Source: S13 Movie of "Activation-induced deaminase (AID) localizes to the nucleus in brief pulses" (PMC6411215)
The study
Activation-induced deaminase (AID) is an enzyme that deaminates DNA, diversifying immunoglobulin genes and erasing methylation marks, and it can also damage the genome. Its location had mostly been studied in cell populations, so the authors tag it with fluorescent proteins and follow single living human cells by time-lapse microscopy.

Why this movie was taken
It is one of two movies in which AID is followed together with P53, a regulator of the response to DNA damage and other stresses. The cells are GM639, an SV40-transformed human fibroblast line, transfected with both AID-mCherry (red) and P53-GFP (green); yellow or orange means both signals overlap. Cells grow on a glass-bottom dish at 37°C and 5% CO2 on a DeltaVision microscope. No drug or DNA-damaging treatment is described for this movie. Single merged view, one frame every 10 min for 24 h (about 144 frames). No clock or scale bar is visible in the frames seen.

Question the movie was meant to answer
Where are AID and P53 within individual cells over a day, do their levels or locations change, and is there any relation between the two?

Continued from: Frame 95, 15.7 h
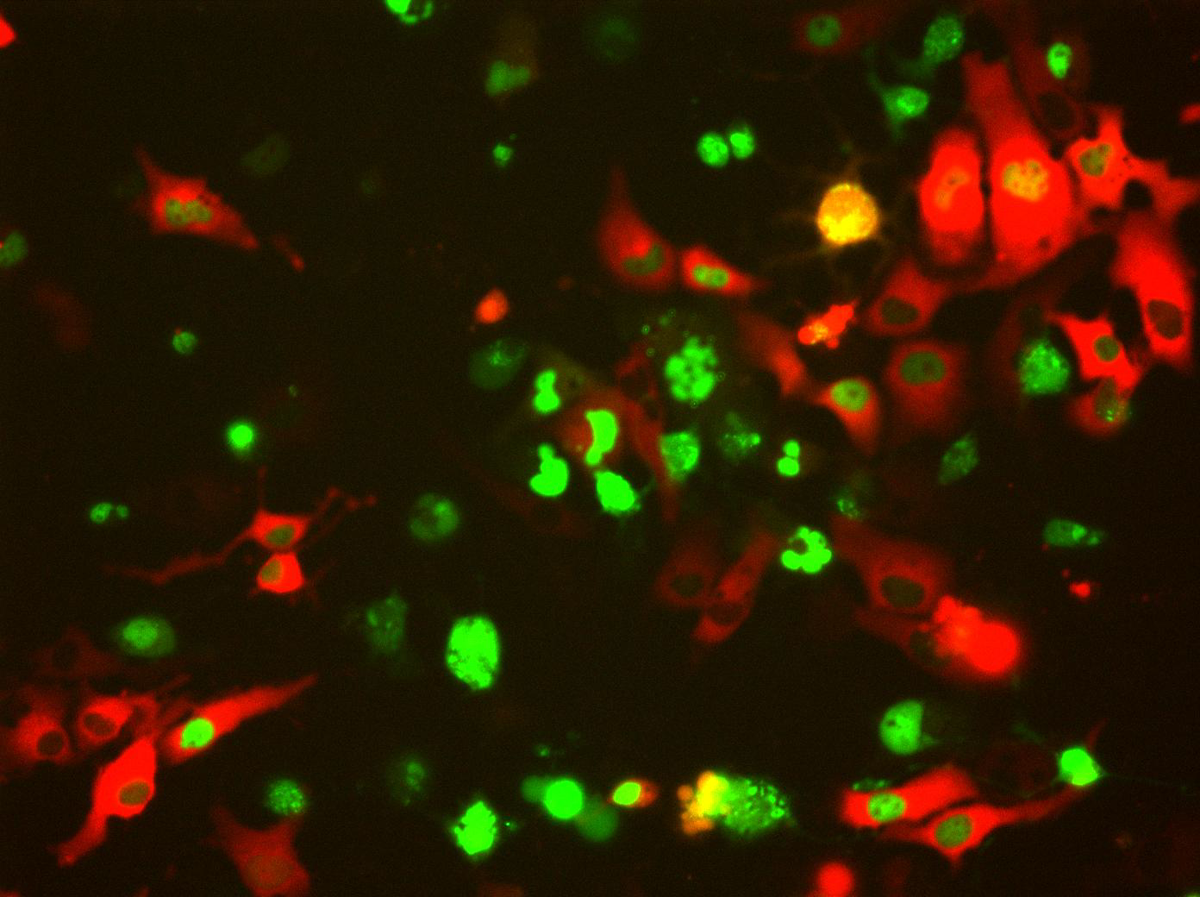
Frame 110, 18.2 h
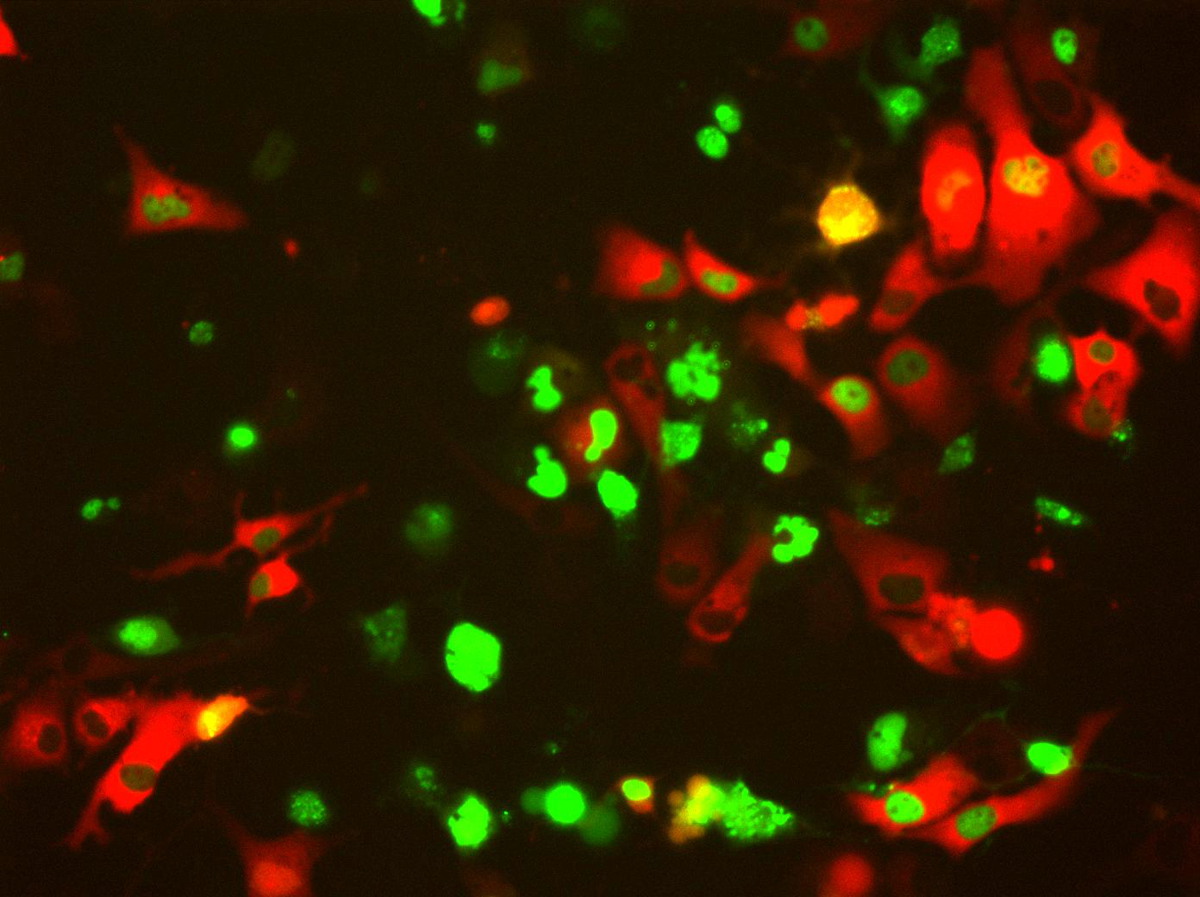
Three different spread cells of the upper-right group briefly lose nuclear exclusion of AID. In the large elongated cell at the right edge, AID-mCherry is excluded at 16.2 h, fills the nucleus at 16.3–16.5 h, and is mostly excluded again by 16.8 h; its faint nuclear P53-GFP drops slightly. The cell above it, which admitted AID at 13.3–13.5 h, does so again at 18.0 h: nuclear P53 falls and cytoplasmic P53 rises, with AID largely out again by 18.2 h. A smaller cell below the large AID-rich pair also fills at 17.8–18.0 h. None rounds or divides. Where P53 is bright enough to judge, it leaks out as AID enters, so recurrent envelope rupture and repair fits better than selective AID entry.

In the lower-left group, the elongated cell with a P53-rich nucleus dies, probably by apoptosis. AID is outside its nucleus at 16.8 h; at 17.0 h its cytoplasm has broken into blebs, and by 17.3 h AID and P53 overlap in a shrunken body, so mixing accompanies collapse rather than preceding it. Its nuclear P53 had risen several-fold over the preceding 15 h, so slow accumulation may have contributed.

A speckled P53-rich cell beside the small right-hand AID cells condenses between 16.5 and 16.8 h, probably through nuclear compaction or rounding rather than new synthesis.

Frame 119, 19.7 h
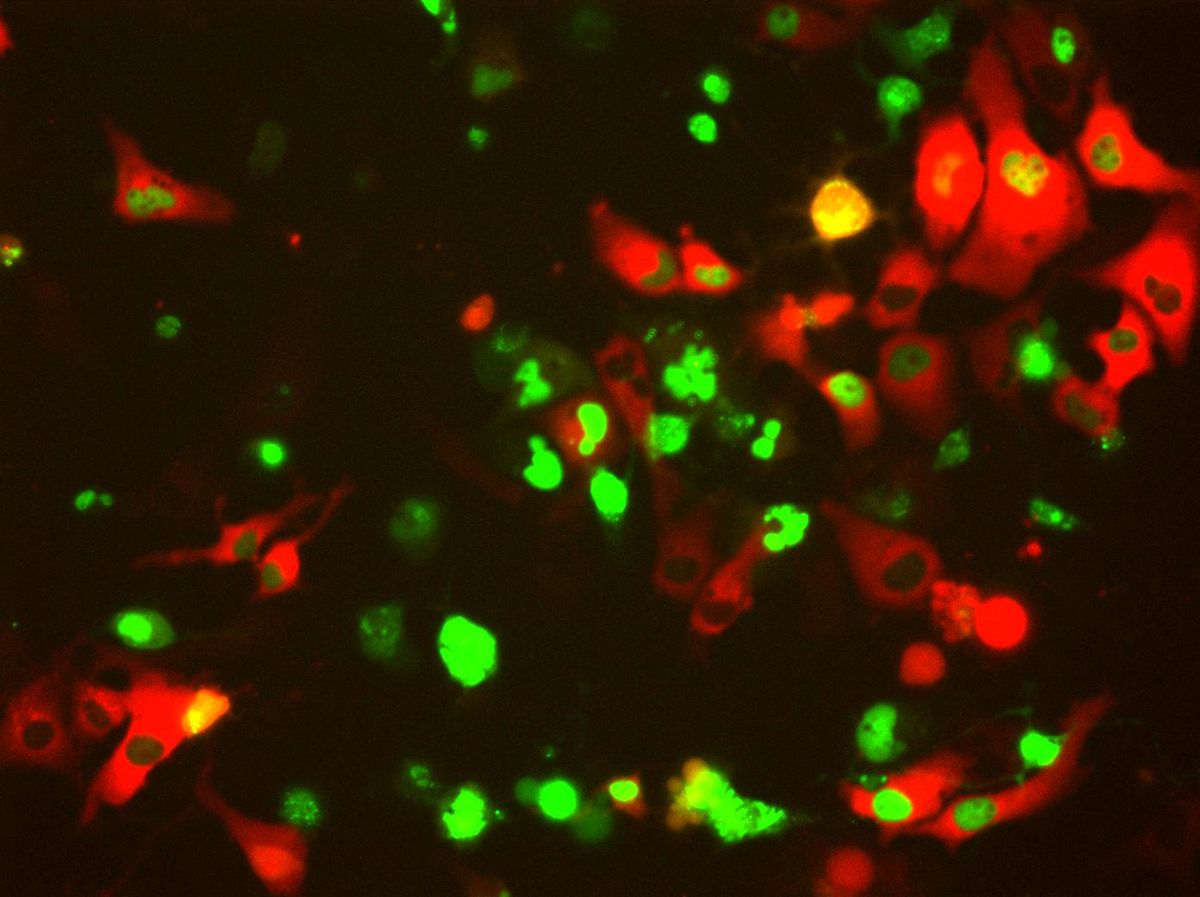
Nuclear exclusion of AID stays the rule in most spread cells, but the smaller cell below the large AID-rich pair loses it again. AID-mCherry seeps into its nucleus from 18.5 h, exceeds cytoplasmic level at 18.8 h and is excluded by 19.2 h. Its faint nuclear P53-GFP drifts down across these repeated entries, as expected if the envelope opens and reseals.

The AID-expressing cell beside the ballooned corpse loses its spread shape between 18.3 and 18.7 h and stays a smooth sphere, with AID-mCherry throughout and little P53-GFP. Mitotic rounding would explain this, but an hour passes without a split, so detachment or early death remains possible.

At the far-left edge, a cell with modest P53 shrinks around 19.3 h into a small body of mixed P53 and AID specks, probably dying by apoptosis. The condensed P53-rich cell beside the small AID pair becomes irregular after 18.7 h, with fainter P53 lobes around a bright core. Blebbing is likely, which would make its earlier compaction a step toward death, though respreading could look similar. The AID pair itself pulls apart by 19.0 h, both members keeping AID outside their nuclei, so neighbouring deaths do not by themselves trigger AID entry.

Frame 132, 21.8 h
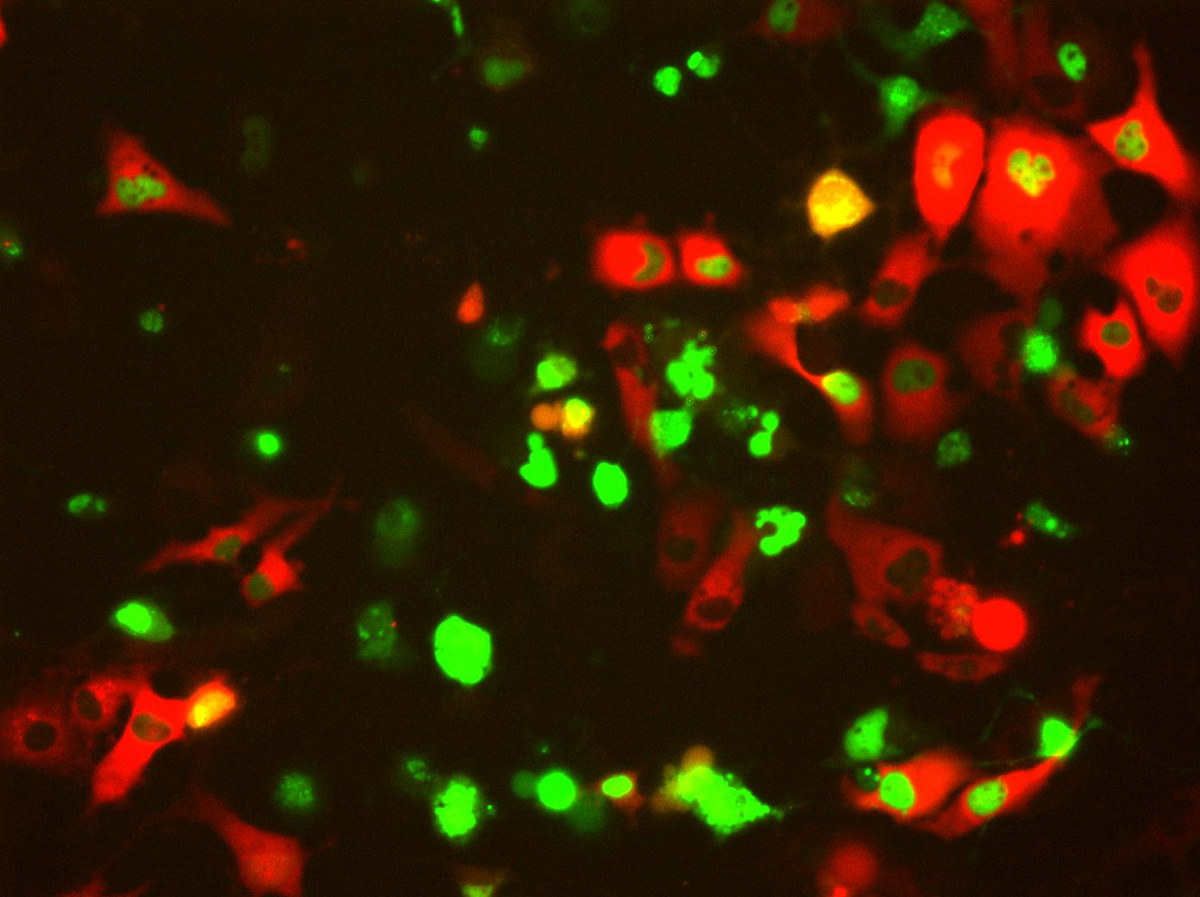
Brief nuclear entry of AID recurs in spread cells. In the smaller cell below the large AID-rich pair, AID-mCherry fills the nucleus at 19.8–20.0 h and is excluded by 20.2 h, its third entry in just over 2 h. The elongated right-edge cell repeats its 16.5 h event at 21.5 h and largely restores exclusion by 21.7 h. Neither divides, and P53-GFP does not rise. In the lower-right pair, the cell with the brightest nuclear P53 takes up some AID at 21.2 h while cytoplasmic P53 jumps by about half and stays raised, a leak in both directions.

The rounded AID cell beside the ballooned corpse was in mitosis, not dying: it splits between 20.8 and 21.0 h, and its flattened daughters appear to exclude AID by 21.8 h. Two hours or more of rounding suggests slow mitosis.

In the central cluster, an AID cell with a P53-rich nucleus collapses between 20.0 and 20.2 h, mixing both proteins and later extruding an AID-filled bleb, probably by apoptosis. Its neighbour, whose P53 had regathered into lobes, loses it into the cytoplasm a second time at 20.3 h, so its nucleus probably ruptured again; it compacts at 21.5 h and may be dying too.

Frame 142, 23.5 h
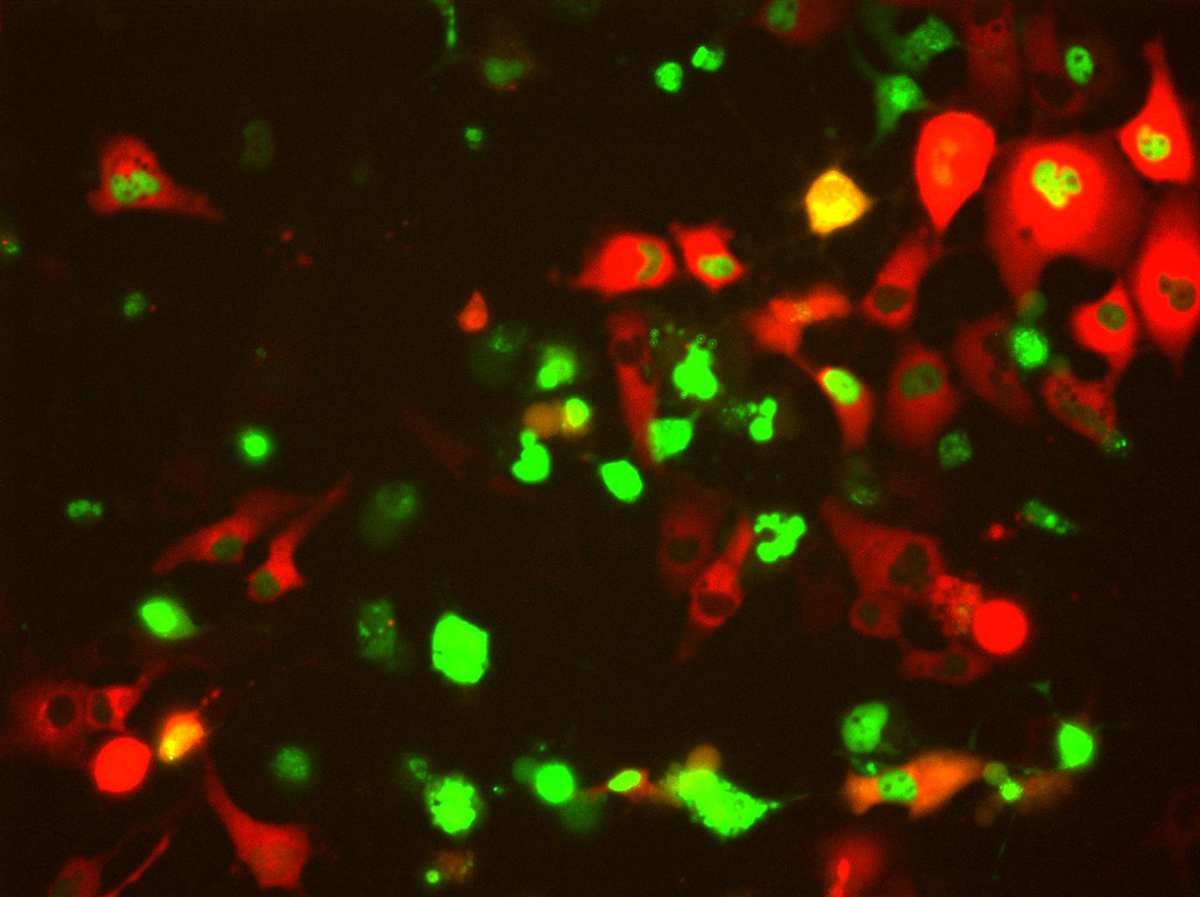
AID loses nuclear exclusion in the fibroblast touching the corpse in the lower-left group, and this cell then rounds. AID-mCherry surrounds a nucleus with modest P53-GFP at 21.8 h but covers it by 22.2 h, while the cell is still elongated. The cell retracts from 22.3 h and is nearly a smooth sphere by 23.5 h. Unlike the brief entries, exclusion does not return, so mitosis with nuclear envelope breakdown is likely, though no split is seen.

In the lower-right pair, the slender cell dies, probably by apoptosis, after its nuclear P53 had risen several-fold over the day. It collapses at 22.0 h into a body mixing both proteins, fragments by 22.3 h, then loses much of its AID signal from 22.7 h, probably through membrane leakage. Its neighbour had begun losing nuclear P53 before this collapse, and the loss now proceeds in steps: cytoplasmic P53 rises further by 22.7 h, and at 23.3 h AID enters the nucleus for one frame as nuclear P53 drops. Repeated envelope rupture is likely, with P53 re-import failing to keep up.

The newest daughters near the ballooned corpse spread with AID-excluding nuclei, confirming re-sorting after mitosis.

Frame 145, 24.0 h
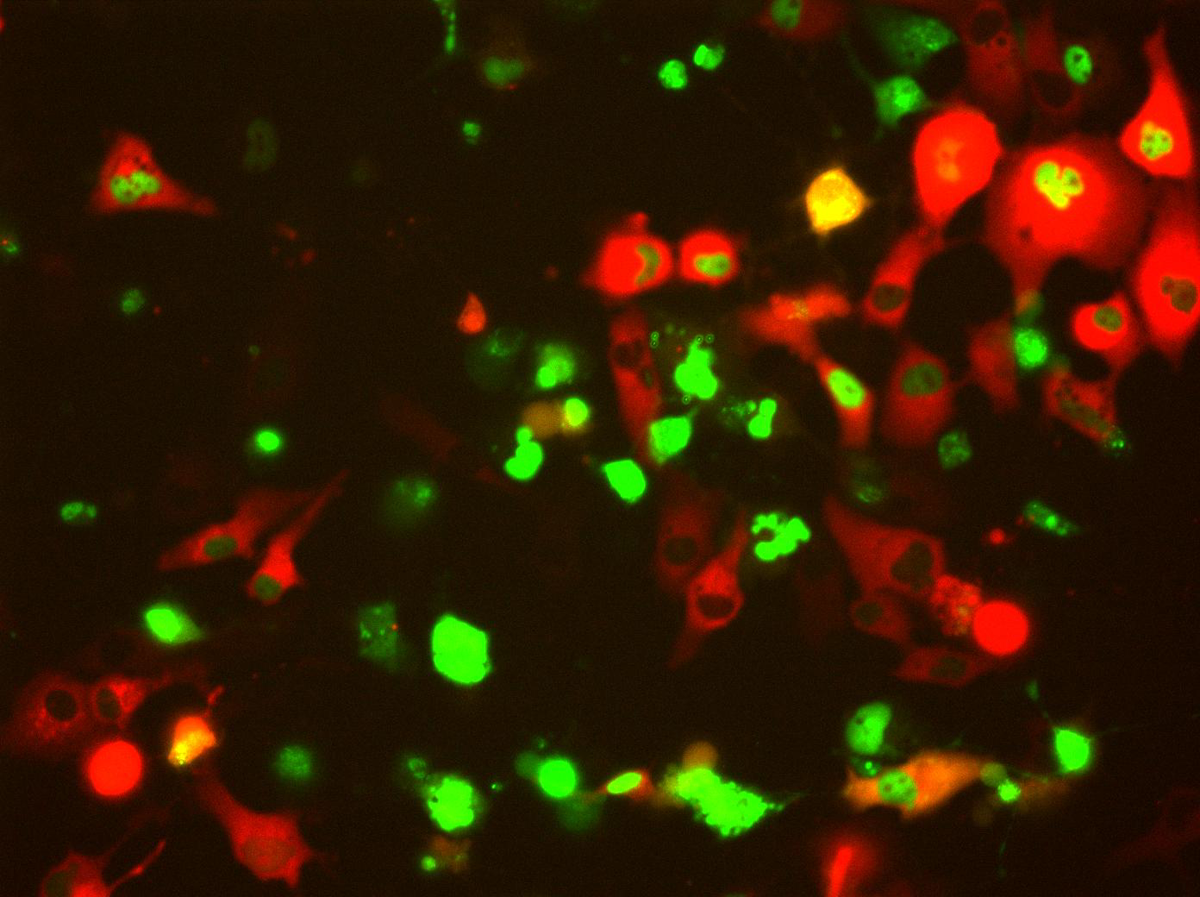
Two neighbouring AID-rich cells above the central cluster contract in the last half hour, yet keep P53 in their nuclei and AID-mCherry mostly around them. Between 23.8 and 24.0 h the right member loses its angular outline and becomes nearly round, while the left retracts its edge and grows a small AID-filled bulge. Actomyosin contraction would explain both, possibly early apoptosis, but neither collapses or fragments before the movie ends. P53-GFP shows no clear jump first.

An AID cell beside the speckled P53 body in the upper-right group also retracts, becoming compact and brighter in AID, probably through thickening. The rounded lower-left cell remains an unsplit sphere, so mitosis there stays unconfirmed. The leaky cell of the lower-right pair keeps losing P53 from nucleus to cytoplasm.

Elsewhere, spread cells keep AID outside nuclei. Over the day, strong nuclear P53 persisted for hours without AID entry, and no AID entry followed a sudden P53 rise. The two do change together in another way: when AID briefly enters, nuclear P53 tends to fall, as if the barrier between the compartments had opened.

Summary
These fibroblasts keep two proteins apart: AID-mCherry is mostly cytoplasmic, probably through CRM1-dependent export and retention, while P53-GFP is mostly nuclear. About twenty times, in at least seven spread cells, AID briefly entered the nucleus and was excluded again, usually within 10 to 30 minutes and without division (for example 5.5, 7.5–7.7, 13.3–13.5, 14.8, 16.3–16.5, 18.0, 18.8 and 21.5 h). In most clear cases nuclear P53 fell at the same time, and in the strongest it also rose in the cytoplasm. This two-way mixing fits transient nuclear envelope rupture and repair better than selective AID import, though nothing here marks the envelope.

Mitosis mixed the compartments for longer: cells rounded, split (4.5, 13.0 and 21.0 h), and their daughters excluded AID again. A fourth cell filled with AID from 22.2 h and rounded, but had not split by 24.0 h.

Apparent cell death recurred, beginning near 6.7, 8.5, 12.3, 13.0, 14.3, 17.0, 19.3, 20.2, 21.5 and 22.0 h. Where preceding frames were clear, AID mostly stayed outside the nucleus until collapse. Some dying cells had strong P53, others little.

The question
Largely answered for location. AID is usually cytoplasmic and P53 nuclear, often within one cell, as the 0.0, 8.5 and 15.7 h frames show. AID location changes briefly and repeatedly. P53 level rises slowly, several-fold over the day, in many AID-expressing nuclei but not all; accumulating reporter is a likely cause, since total AID signal rises too. I see no AID entry following a sudden P53 rise, and the tapered cell kept P53 high while largely excluding AID until it died at 12.3 h. The relation visible is opposite movement: AID in, P53 partly out. Uneven transfection, P53 stabilised by T antigen, 10 min sampling and saturated signals leave regulated exchange or a delayed relation possible.

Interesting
1. The same cells admitted AID repeatedly: the cell right of the large pair at 8.5–8.7, 11.0, 13.3–13.5 and 18.0 h, and the spindle-shaped cell at 2.8, 6.2, 7.5–7.7 and 9.5 h. Weak lamina or irregular nuclei may predispose them. An inert nuclear reporter with a rupture marker such as BAF or cGAS, with and without a CRM1 inhibitor, would separate rupture from transport.

2. Lost P53 returned more slowly than AID was expelled. In the central lobed nucleus, P53 dispersed at 4.0–4.3 h, regathered into lobes by 11.5 h and dispersed again at 20.3 h. Slow import, or P53 held in the cytoplasm, could explain this. Photobleaching nuclear P53 in intact nuclei would give its import rate.

3. A lower-right cell began leaking P53 at 21.2 h, about 50 minutes before its neighbour collapsed at 22.0 h, and leaked further in steps to 24.0 h. The neighbour's death therefore did not start it. Whether very high nuclear P53 or contraction weakens the envelope is untested; comparing cells by P53 level, with catalytically inactive AID and γH2AX staining, would help.

